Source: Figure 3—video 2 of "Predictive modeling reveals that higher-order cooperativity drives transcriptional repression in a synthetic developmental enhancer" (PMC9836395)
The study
The authors put binding sites for the repressor Runt into the Bicoid-activated hunchback P2 enhancer, film transcription in living Drosophila melanogaster embryos, and test whether thermodynamic models predict the output from the measured levels of Bicoid and Runt.

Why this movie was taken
It measures one of the inputs, Runt. A LlamaTag that binds eGFP is fused to the endogenous Runt protein, and eGFP is supplied maternally (vasa driver), so nuclear eGFP signal reports Runt; unbound eGFP adds background. Confocal movie, one grey channel, one panel, nuclear cycles 13 and 14. The paper's example snapshot spans 20–60% of embryo length; orientation is not labelled here. Methods give one frame per minute and a 2.5 µm z-stack with 0.5 µm steps. Printed clock 0 to 66 min; scale bar 20 µm. The methods line is LlamaTag-Runt; +; vasa-eGFP, His2Av-iRFP; the caption's genotype (eGFP-Bicoid; His2Av-mRFP; +) repeats that of the Bicoid movie and is probably an error.

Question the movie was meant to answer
Where along the embryo, when, and how strongly does Runt signal appear in nuclei?

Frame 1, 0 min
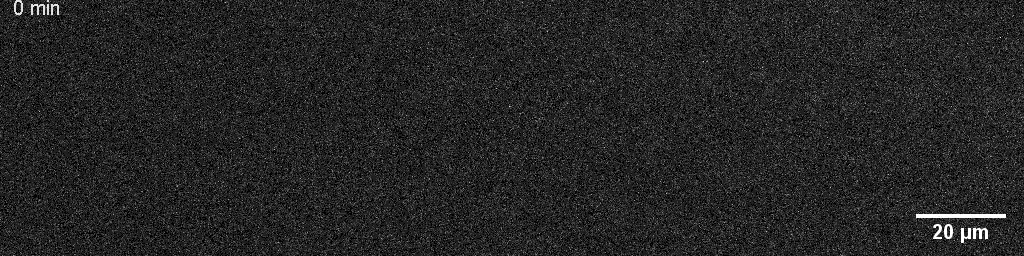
The blastoderm embryo filmed here is a syncytium: thousands of nuclei share one cytoplasm just beneath the surface, dividing nearly in unison until they pause in cycle 14 and membranes enclose them. Maternal Bicoid, graded from the anterior, activates hunchback P2. Runt, a DNA-binding protein made from the embryo's own genes, acts as the repressor at the sites the authors added. From other work, early runt expression is broad and resolves into seven pair-rule stripes during cycle 14.

Runt's LlamaTag, a nanobody, captures mature maternal eGFP already in the cytoplasm, and Runt carries it into nuclei. The readout therefore avoids the delay of fluorophore maturation, which matters for a protein that changes within minutes. Free eGFP can also enter nuclei, so only signal above that background reports Runt.

At this moment Runt has no detectable nuclear accumulation: the signal is dim and grainy throughout, with no nuclei standing out even in the close-up. The eGFP haze rises only weakly and smoothly toward the scale-bar end, a slope that a little released Runt, embryo curvature or uneven illumination could each give. The embryo is probably at the start of cycle 13, with little Runt yet made, or still in the preceding mitosis, when nuclear contents mix with cytoplasm. Without the histone channel these cannot be separated, and low Runt hidden by noise remains possible.

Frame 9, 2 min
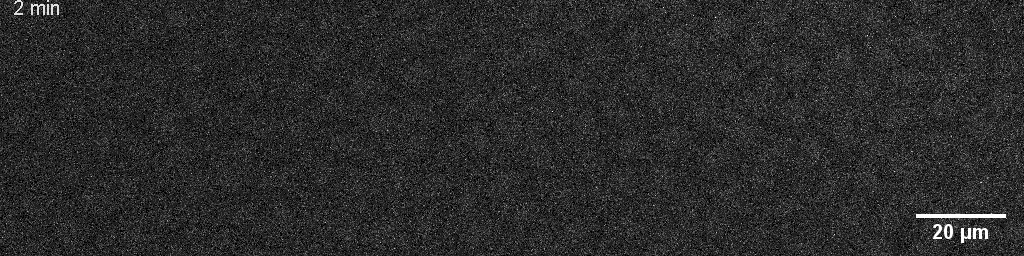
Nuclei are probably re-forming their envelopes after mitosis and beginning to import eGFP. At 0 and 1 min the signal was even grain, but at 2 min faint, soft-edged patches, several micrometres across and roughly nuclear in size and spacing, lift just above it. They appear over much of the field within about a minute, which suits nuclei leaving division together and refilling from the shared cytoplasm better than each nucleus slowly building up newly made Runt. This favours the earlier option that the movie opened around the mitosis before cycle 13.

The imported material could be Runt carrying eGFP, free eGFP, or both. Runt left from the previous cycle could be re-imported without new synthesis, whereas free eGFP would enter nuclei even without Runt. The patches are slightly clearer toward the scale-bar end, but contrast is too close to noise to call a Runt pattern along the embryo. In the close-up, individual nuclei still cannot be outlined.

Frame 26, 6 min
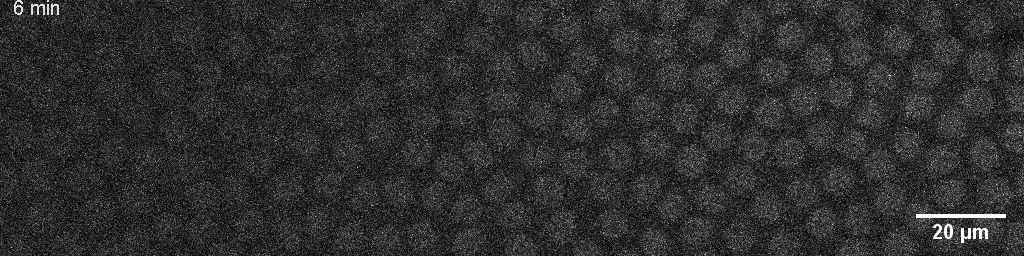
Nuclei are steadily concentrating eGFP, and now do so much more strongly toward the scale-bar end. At 3 min only vague discs stood out there; by 5 and 6 min round nuclei about 6 µm across have clear edges against darker cytoplasm, while those at the opposite end barely exceed background. The earlier hint of a difference along the embryo is now a sustained gradient.

Free maternal eGFP should be roughly uniform and enter all nuclei, so the graded part most likely reports LlamaTag-Runt carrying eGFP inward. Re-import of inherited Runt and new translation probably both contribute, and the movie cannot separate them. Early runt expression is known to be weak near the anterior, so the scale-bar end is probably nearer mid-embryo, though embryo curvature or focal depth could exaggerate the slope. The neighbouring nuclei resemble one another, with no stripes, which fits early, broad runt expression in cycle 13.

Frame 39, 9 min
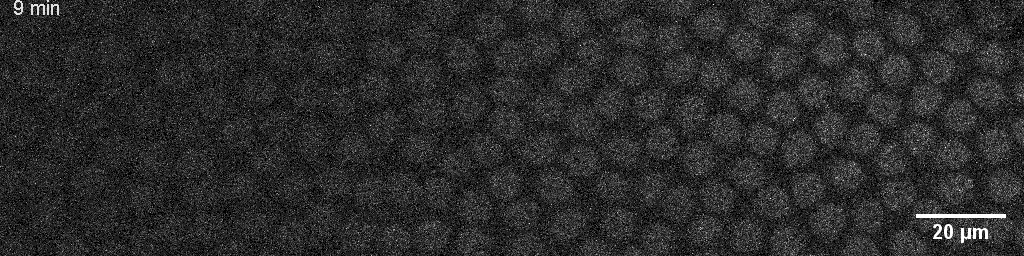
Nuclei toward the scale-bar end keep enlarging through interphase while adding to their Runt. They widen only slightly, from about 6.7 to about 7 µm, between 6 and 9 min, yet the signal inside them rises by about 15% above the eGFP haze. If they are roughly spherical, the eGFP each holds must therefore have risen clearly. Import of LlamaTag-Runt thus outpaces nuclear growth.

The cytoplasm between these nuclei does not visibly empty, so the sharper contrast comes mainly from brighter nuclei. The added eGFP was probably captured by Runt from the deeper cytoplasm, or replaced there as fast as it was carried inward.

Nuclei at the opposite end remain barely above the haze. They share nearly the same cycle timing, so a general delay in import is an unlikely reason; low local Runt explains it better, with free eGFP adding only weak nuclear contrast. Defocus at that end is still possible. The gradient stays smooth, without stripes, and no nuclei have lost their outlines to a new mitosis.

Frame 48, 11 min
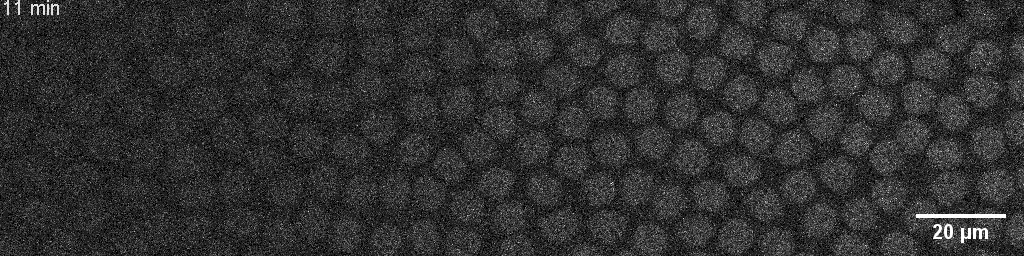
Runt probably keeps building up in interphase nuclei, from the scale-bar end to the middle of the field. Nuclei near mid-field were blurred at 9 min, but at 10 and 11 min they have rounder, firmer outlines, so recognisable nuclei extend further toward the dim end. Their signal rises by roughly 15%, and nuclei nearest the scale bar gain about 10%. This need not mean that Runt is spreading along the embryo: if every nucleus in a graded field gains in proportion, more of them rise above the eGFP haze. Minute-to-minute display flicker makes up part of the rise.

Nuclei nearest the scale bar widen little, so their rapid post-mitotic swelling is probably slowing, while import still exceeds Runt loss and export. Neighbours remain similar, and the slope is smooth and unstriped. All distinct nuclei keep closed, round outlines, so there is no sign yet of the mitosis that would end cycle 13.

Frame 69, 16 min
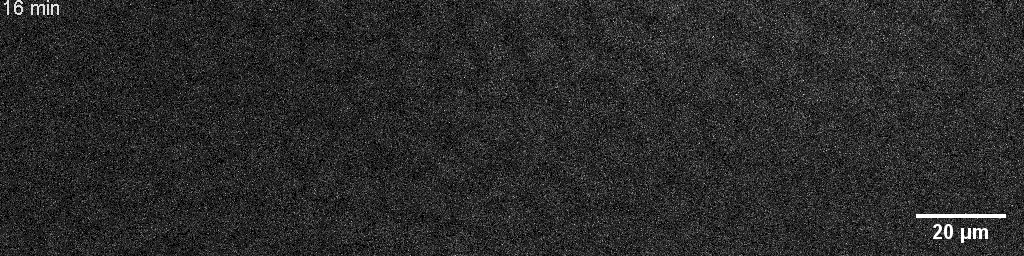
Nuclei have entered the mitosis that ends cycle 13 and released their Runt into the shared cytoplasm. They stay round and well filled through 14 min. At 15 min those nearest the scale bar, toward one lateral edge, blur first and the dark cytoplasm between them fills in, while mid-field nuclei keep their outlines; by 16 min almost none stand out. Division therefore probably sweeps obliquely as a wave from the scale-bar end, crossing the field in a minute or two.

In fly embryos the envelope becomes leaky at the spindle poles early in mitosis, letting soluble proteins escape. The filling gaps favour such mixing over Runt destruction, though some degradation could be hidden, since freed eGFP would still glow. Roughly 13 minutes of visible interphase fits cycle 13.

A slope in the haze persists without nuclei. It is about twice as steep across the field as at 0 min, before cycle 13 nuclei formed, so a large part of it is probably released Runt-bound eGFP lingering where nuclei held most. Embryo curvature or uneven illumination may supply the rest.

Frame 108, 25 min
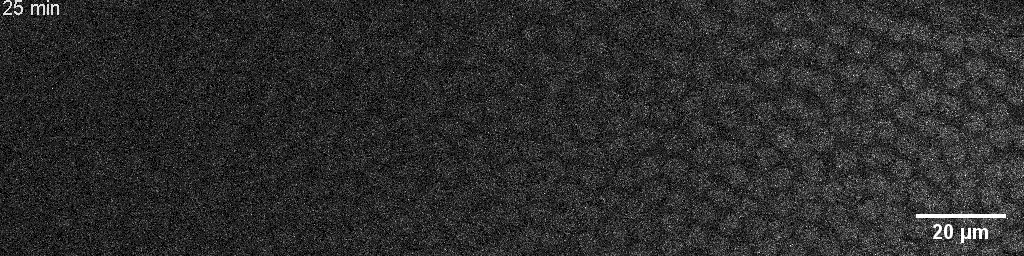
Nuclei have completed the mitosis and are refilling with Runt at the start of cycle 14. The last mid-field outlines vanish by 17 min, and no nuclei can be seen until 22 min. At 23 min small discs emerge near the scale-bar end, and by 25 min closely packed nuclei about 4.5 µm across reach mid-field. They are smaller and denser than those of late cycle 13, as expected after division.

Refilling this quickly probably draws on Runt already in the cytoplasm, both released at mitosis and newly translated. Nuclei rise above their surroundings no faster than in cycle 13, but both they and the cytoplasm between them start from a higher level, which suggests a larger pool. The scale-bar end leads, which fits mitotic exit following the entry wave, though higher Runt there would also reveal nuclei sooner.

The mid-field haze left after nuclear release fades by about half between 16 and 19 min, probably as Runt-bound eGFP disperses or Runt is lost; bleaching could add. From about 21 min the haze near the scale bar climbs again, just before nuclei appear there. A gradient that weakens and re-forms within minutes cannot be fixed optics alone, so it is probably largely real Runt. No stripes are visible yet.

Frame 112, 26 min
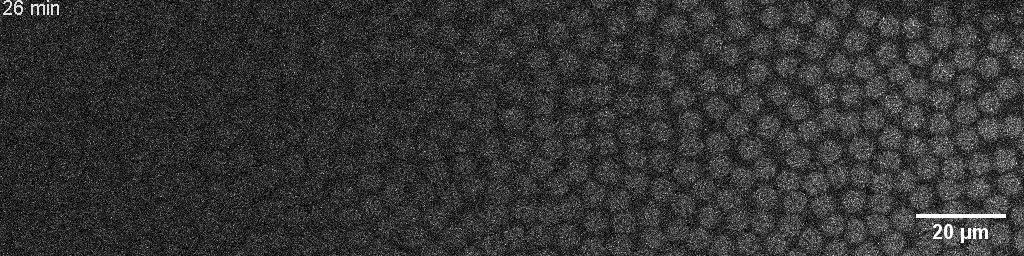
Early cycle 14 nuclei are drawing in Runt and become sharply distinct from their surroundings within a minute. At 25 min neighbours near the scale bar still blurred together; by 26 min they are separate, rounded discs about 5 µm across. Their signal above the haze rises by more than a third, but the cytoplasm between them does not empty, and the average signal of the whole layer near the scale bar goes up too. Redistribution within this layer is therefore not enough. LlamaTag-Runt is probably also bringing eGFP up from deeper cytoplasm, as new or recycled Runt binds it. Some of the sharpening comes from nuclei moving less: they have shifted about 3 µm since 25 min, when their gaps were smeared.

Recognisable nuclei now extend past mid-field, but contrast still fades smoothly toward the far end, where few can be outlined. The graded Runt pattern has therefore re-formed after division, without stripes.

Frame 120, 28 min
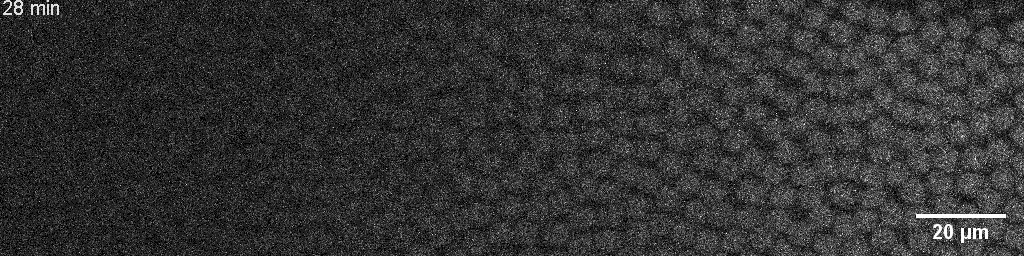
Nuclei probably keep their Runt through this interval, while the cortical layer holding them shifts along the embryo. At 27 min they remain separate discs and are recognisable slightly further past mid-field, consistent with continued import. At 28 min neighbours merge and the dark cytoplasmic gaps become streaks lying mostly along the embryo's length. The layer has moved about 2 µm toward the dim end, and movement while the z-stack was collected would smear nuclei this way.

Renewed mitosis is unlikely: these nuclei re-formed only about five minutes ago, cycle 14 has a long interphase, and many gaps persist instead of filling as they did at 15–16 min. In other syncytial embryos, nuclei move collectively along the long axis after each division, keeping their neighbours (PMC3813724), so a late phase of that flow is a plausible guess; whole-embryo drift is another.

The lower nuclear contrast should therefore not be read as Runt loss: averaged over nuclei and gaps, the signal near the scale bar rises slightly across the interval. The smooth gradient remains, without stripes.

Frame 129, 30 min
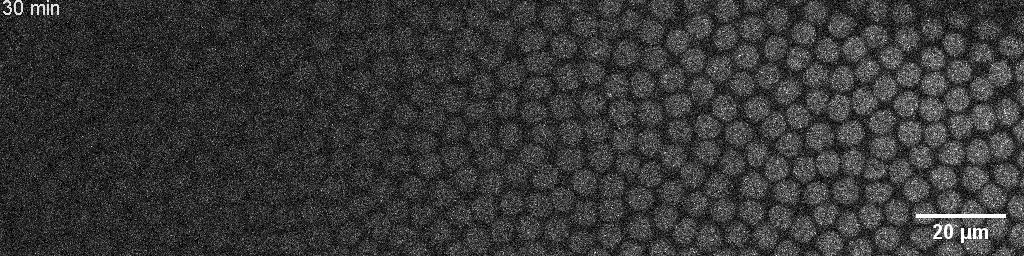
Nuclei have kept their Runt through the disturbance and are probably still adding to it now that the cortex is settling. At 29 min nuclei near the scale bar separate again into discs, and by 30 min they are round and firmly outlined, about 5.5 µm across, with dark cytoplasm between them. A return within two minutes, without any filled-in, nucleus-free stage, argues strongly against mitosis and supports the motion-blur explanation for 28 min.

At 29 min the mid-field gaps are stretched across the embryo's length, not along it, so the movement changed direction. A simple recoil along the axis, as I suggested, now fits less well than a turning cortical flow or whole-embryo drift.

Nuclei are recognisable well past mid-field toward the dim end, which fits continued Runt import, although steadier nuclei would also be easier to see. Runt still falls smoothly along the embryo, with neighbours alike and no stripes.

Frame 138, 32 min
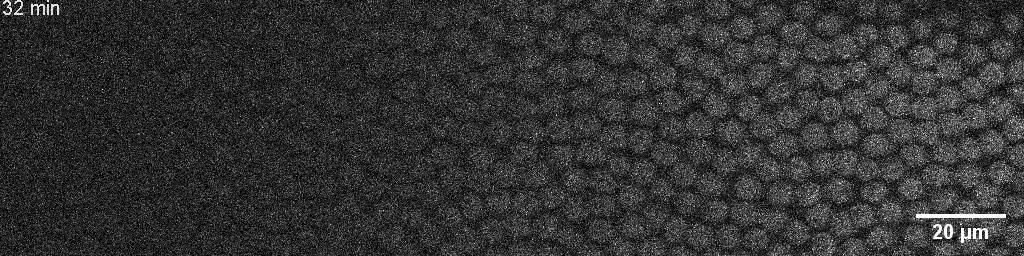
The nuclei have kept their Runt, and the cortical layer carrying them has moved again. At 31 min they are still firmly outlined discs about 5.5 µm across, much as at 30 min. By 32 min the same group near the scale bar has shifted roughly 2 µm toward the dim end with its neighbour arrangement intact, and many nuclei blur together along the embryo's length. Preserved neighbours, surviving gaps and no doubling in number argue against mitosis; the paler nuclei are most simply motion-smeared.

I was premature in saying at 30 min that the cortex was settling. A recurring shift, with a quiet minute or two between, fits a single post-mitotic recoil poorly. Intermittent flow of cortex and yolk, or drift of the whole embryo, is more likely, and a field moving as one unit cannot separate them.

No Runt gain or loss can be read across this interval. The gradient remains smooth, without stripes.

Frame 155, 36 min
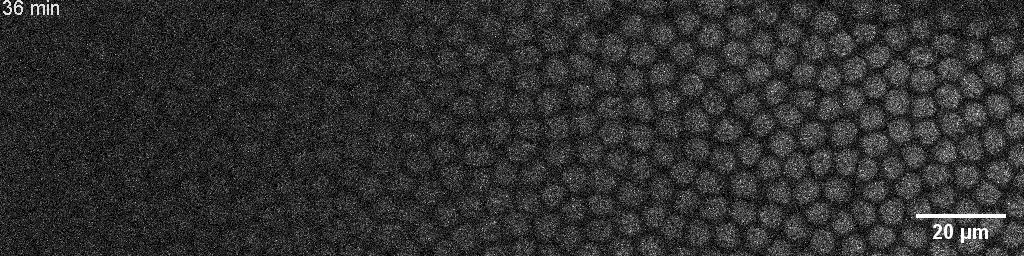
Nuclei have held most of their Runt through the last movement and now keep it near a steady level, perhaps just past its peak. By 33 min the smeared nuclei near the scale bar are again separate, rounded discs, in the same neighbour arrangement. They are slightly narrower than at 31 min, about 5 µm across, and the cytoplasm between them is darker, probably because the movement left a slightly different depth in focus. Over the next three minutes they shift by about a micrometre or less. Their signal is level to 35 min and a little lower at 36 min, ending roughly a tenth below that at 31 min. Runt import therefore at best about balances export and degradation; part of the difference may be depth or display flicker.

These nuclei have been visible for about 13 minutes, roughly the span after which cycle 13 nuclei divided, yet their outlines remain closed. That fits the long cycle 14 interphase. The cortex is quieter than before; cellularisation may be starting, but membranes are unlabelled here.

Runt still falls smoothly from the scale-bar end and neighbours stay alike, so stripes have not yet resolved in this field.

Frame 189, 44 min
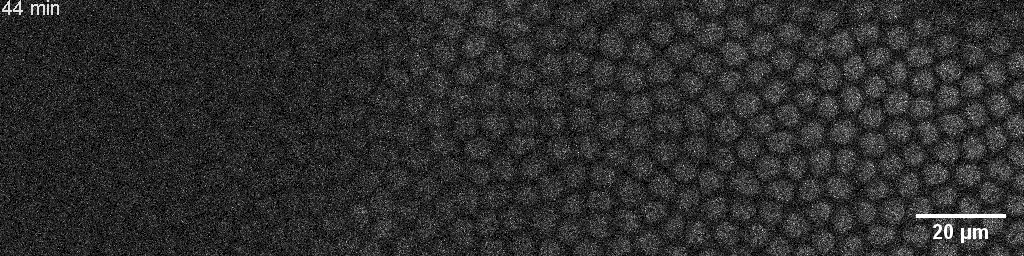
Runt's smooth gradient is starting to resolve into a pattern. By 42 and more clearly 44 min, nuclei a little past mid-field toward the dim end, especially near one lateral edge of the field, look brighter than those between them and the scale bar. Beyond them, the faint nuclei still recognisable at 36 min have sunk into the eGFP haze, so the boundary is steeper. The timing and place suit an early pair-rule stripe, as runt moves from broad expression to stripe-specific control, first driven by compact enhancers that read the gap genes (PMC5035143). The band is still weak and patchy, and uneven focus could mimic part of it.

Meanwhile nuclei from mid-field to the scale bar lose roughly 15% of their signal between 36 and 44 min, gradually and not only in the last minute. They keep their neighbours and closed outlines, so they remain in interphase. Because nuclei of the new band gain about a fifth over the same minutes, bleaching alone cannot explain the pattern. Broad Runt is probably being lost faster than it is replaced, and the steady phase has ended.

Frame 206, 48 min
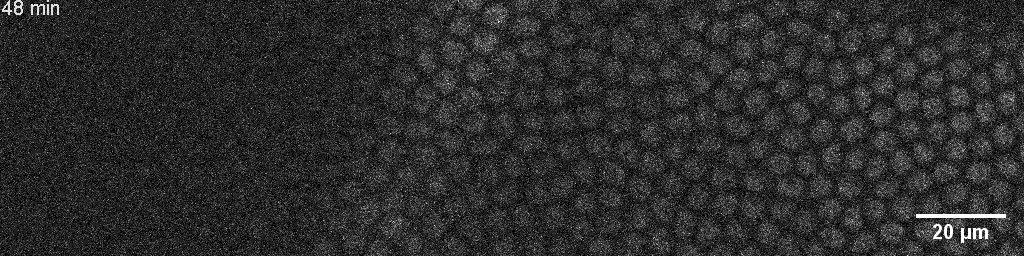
Runt is now resolving into a stripe at the dim-side limit of its domain, with new synthesis probably feeding that stripe while adjacent nuclei lag. The band first hinted at 44 min is no stronger at 45 min, then climbs steadily from 46 to 48 min: its nuclei brighten near one lateral edge, and a fainter patch nearer the dim end links to it at the opposite edge. The band therefore runs obliquely across the embryo, as a stripe might on a curved surface. Because these nuclei gain about 40% while those toward the scale bar become paler, decay elsewhere cannot be the whole cause; local expression probably rises too, though patchy focus could contribute.

If the dim end is anterior and the field resembles the 20–60% example, this is plausibly runt stripe 1. Beyond it almost no nuclei stand out.

Near the scale bar, nuclei lose a further 5–10% under small minute-to-minute fluctuations, continuing the decline of the previous minutes, so Runt there is probably still being lost or renewed too slowly; bleaching may add. Nuclei keep closed outlines and remain in interphase.

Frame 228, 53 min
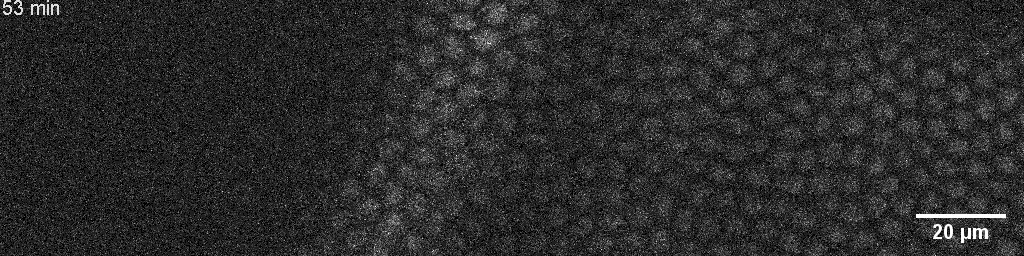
Runt has joined into one continuous stripe, and its nuclei are still gaining protein. At 48 min the band was strong mainly near the lateral edges; by 51–52 min the paler nuclei between them fill in, giving an oblique row roughly three to four nuclei wide, close to the usual width of an early pair-rule stripe. The nuclei bordering it toward the scale bar stay dim, like an emerging interstripe. This supports local runt expression, with new Runt capturing eGFP, over patchy focus.

The stripe overtakes the nuclei near the scale bar at about 50–51 min, having been somewhat dimmer than them at 48 min, and clearly outshines them by 53 min. Bleaching shared across the field would not readily reverse that ranking. Those nuclei fall by about 15% from 48 to 52 min, so Runt is probably being lost there, or made less, as broad expression ends. Blurring at 49 and 53 min affects the stripe too and exaggerates the drop in those minutes. No second stripe is convincing yet, and beyond the first, Runt remains undetectable.

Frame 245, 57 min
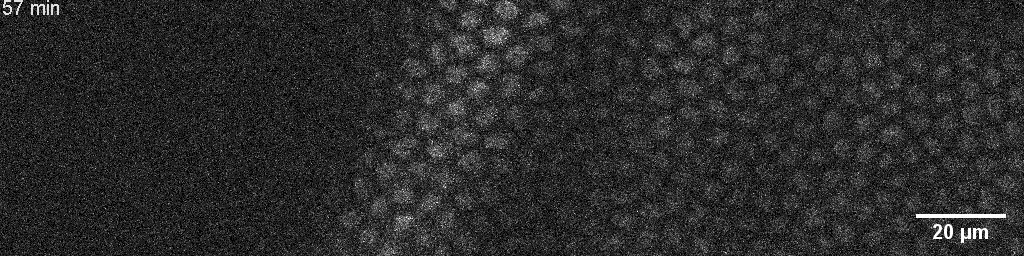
Runt's stripe is consolidating while the neighbouring nuclei lose, or fail to renew, their protein. From 54 to 56 min the stripe's nuclei become separate, well-filled discs along its whole oblique length, and they keep most of that contrast at 57 min. They are about a quarter brighter than before the interval; some of this is recovery from the blur at 53 min, but the gain also holds against the sharper 52 min. The same nuclei can be followed while the cortex shifts about 2–3 µm, so the stripe is held by particular nuclei and does not travel between them.

Next to it, toward the scale bar, a band of nuclei now sits barely above the haze, an increasingly clear interstripe. Beyond that, weaker modulation appears: nuclei centred 45–50 µm from the first stripe, strongest near one lateral edge, and others about 40 µm farther on exceed the nuclei between them by 57 min. These spacings are close to a pair-rule period, so second and third stripes are probably emerging. The second shows mainly near that edge, and the contrast so far comes as much from dimming between the groups as from brightening within them. Nuclei retain intact outlines, as expected in long cycle 14 interphase.

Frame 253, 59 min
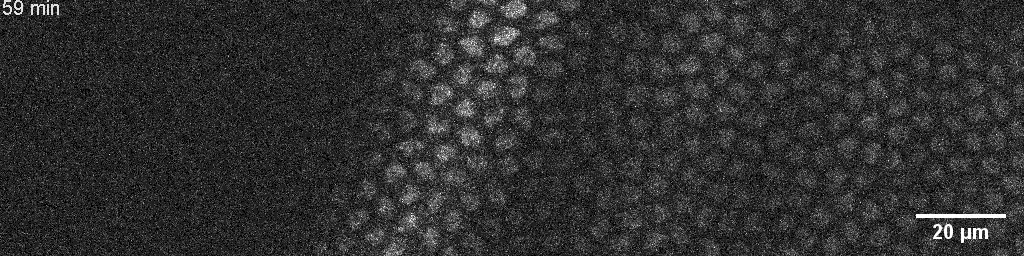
Runt's stripe nuclei are probably still gaining protein, and the stripe is becoming more even from nucleus to nucleus. They change little by 58 min, but at 59 min most are brighter and firmer, including one inside the stripe that had lagged behind its neighbours. The same nuclei keep their places, so this is local filling, most simply continued runt expression and import. Nuclei near the scale bar also sharpen at 59 min, so better focus or less motion explains part of the gain.

The stripe's outer edge now grades through one or two faint nuclei before Runt becomes undetectable, as expected if expression is weaker in cells at the margin.

On the scale-bar side the interstripe remains dim, and beyond it the weaker modulation is firmer. Nuclei of the probable second stripe gain signal, most strongly near one lateral edge but now also across the rest of the field. Those of the third hold theirs, while nuclei between the two stay about a third dimmer. Runt therefore already varies periodically over this region, though much less than in the first stripe.

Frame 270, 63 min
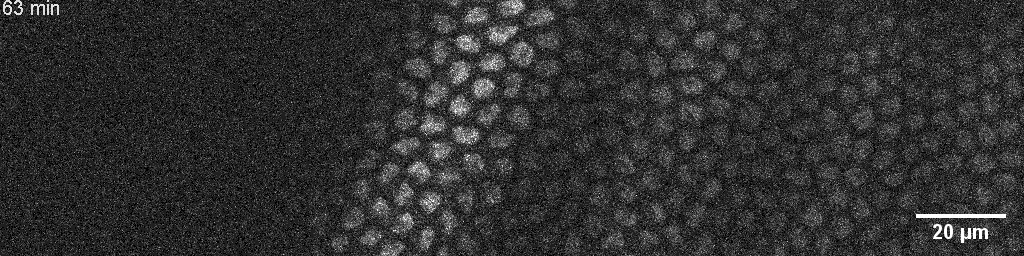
Runt is still building up in its stripe, where nuclei in the central rows now exceed their 59 min signal by about 30%, while nuclei on both margins carry less. Most stripe nuclei hold roughly steady at 60 min, the whole field blurs at 61 min, then firm outlines return by 62 min and fill further at 63 min. Nuclei near the scale bar sharpen again too but do not brighten to match, so the gain is probably local expression and import, with better focus contributing. The same neighbours persist throughout, so the blur was motion or defocus, not mitosis.

Beyond the dim interstripe, Runt modulation strengthens. Nuclei of the probable second stripe, centred 45–50 µm from the first, gain about a fifth and now carry roughly twice the signal of those on either side. A third group about 40 µm farther on holds its level, while nuclei between the groups stay low. Rising signal in the second group, and not only loss around it, suggests that stripe-specific runt expression has begun there too. On the outer side, Runt still ends abruptly, with no detectable nuclei beyond the faint marginal row.

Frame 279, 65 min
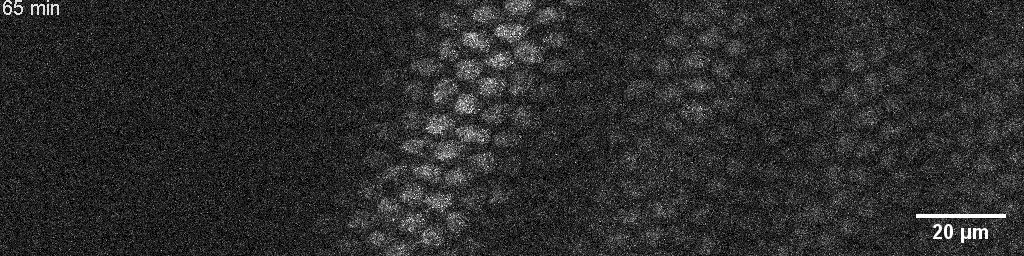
Runt's stripe is probably unchanged over these two minutes. The same nuclei stay filled at 64 min, then by 65 min shift about 1 µm toward the scale-bar end and smear along the embryo's length. Stripe, interstripe and scale-bar nuclei all lose contrast together, so motion or defocus explains the paler signal better than Runt loss, and the preserved neighbour arrangement argues against mitosis.

The blur is a useful test of the weaker pattern. Beyond the interstripe, a group of nuclei near one lateral edge still stands out, as do a few farther toward the scale bar, while nuclei between these groups sink into the haze. A modulation that survives the smear, at the same 45–50 and 40 µm spacings, supports real Runt differences and probably nascent second and third stripes, still patchy and much weaker than the first. Outside the first stripe, on the dim side, Runt remains undetectable.

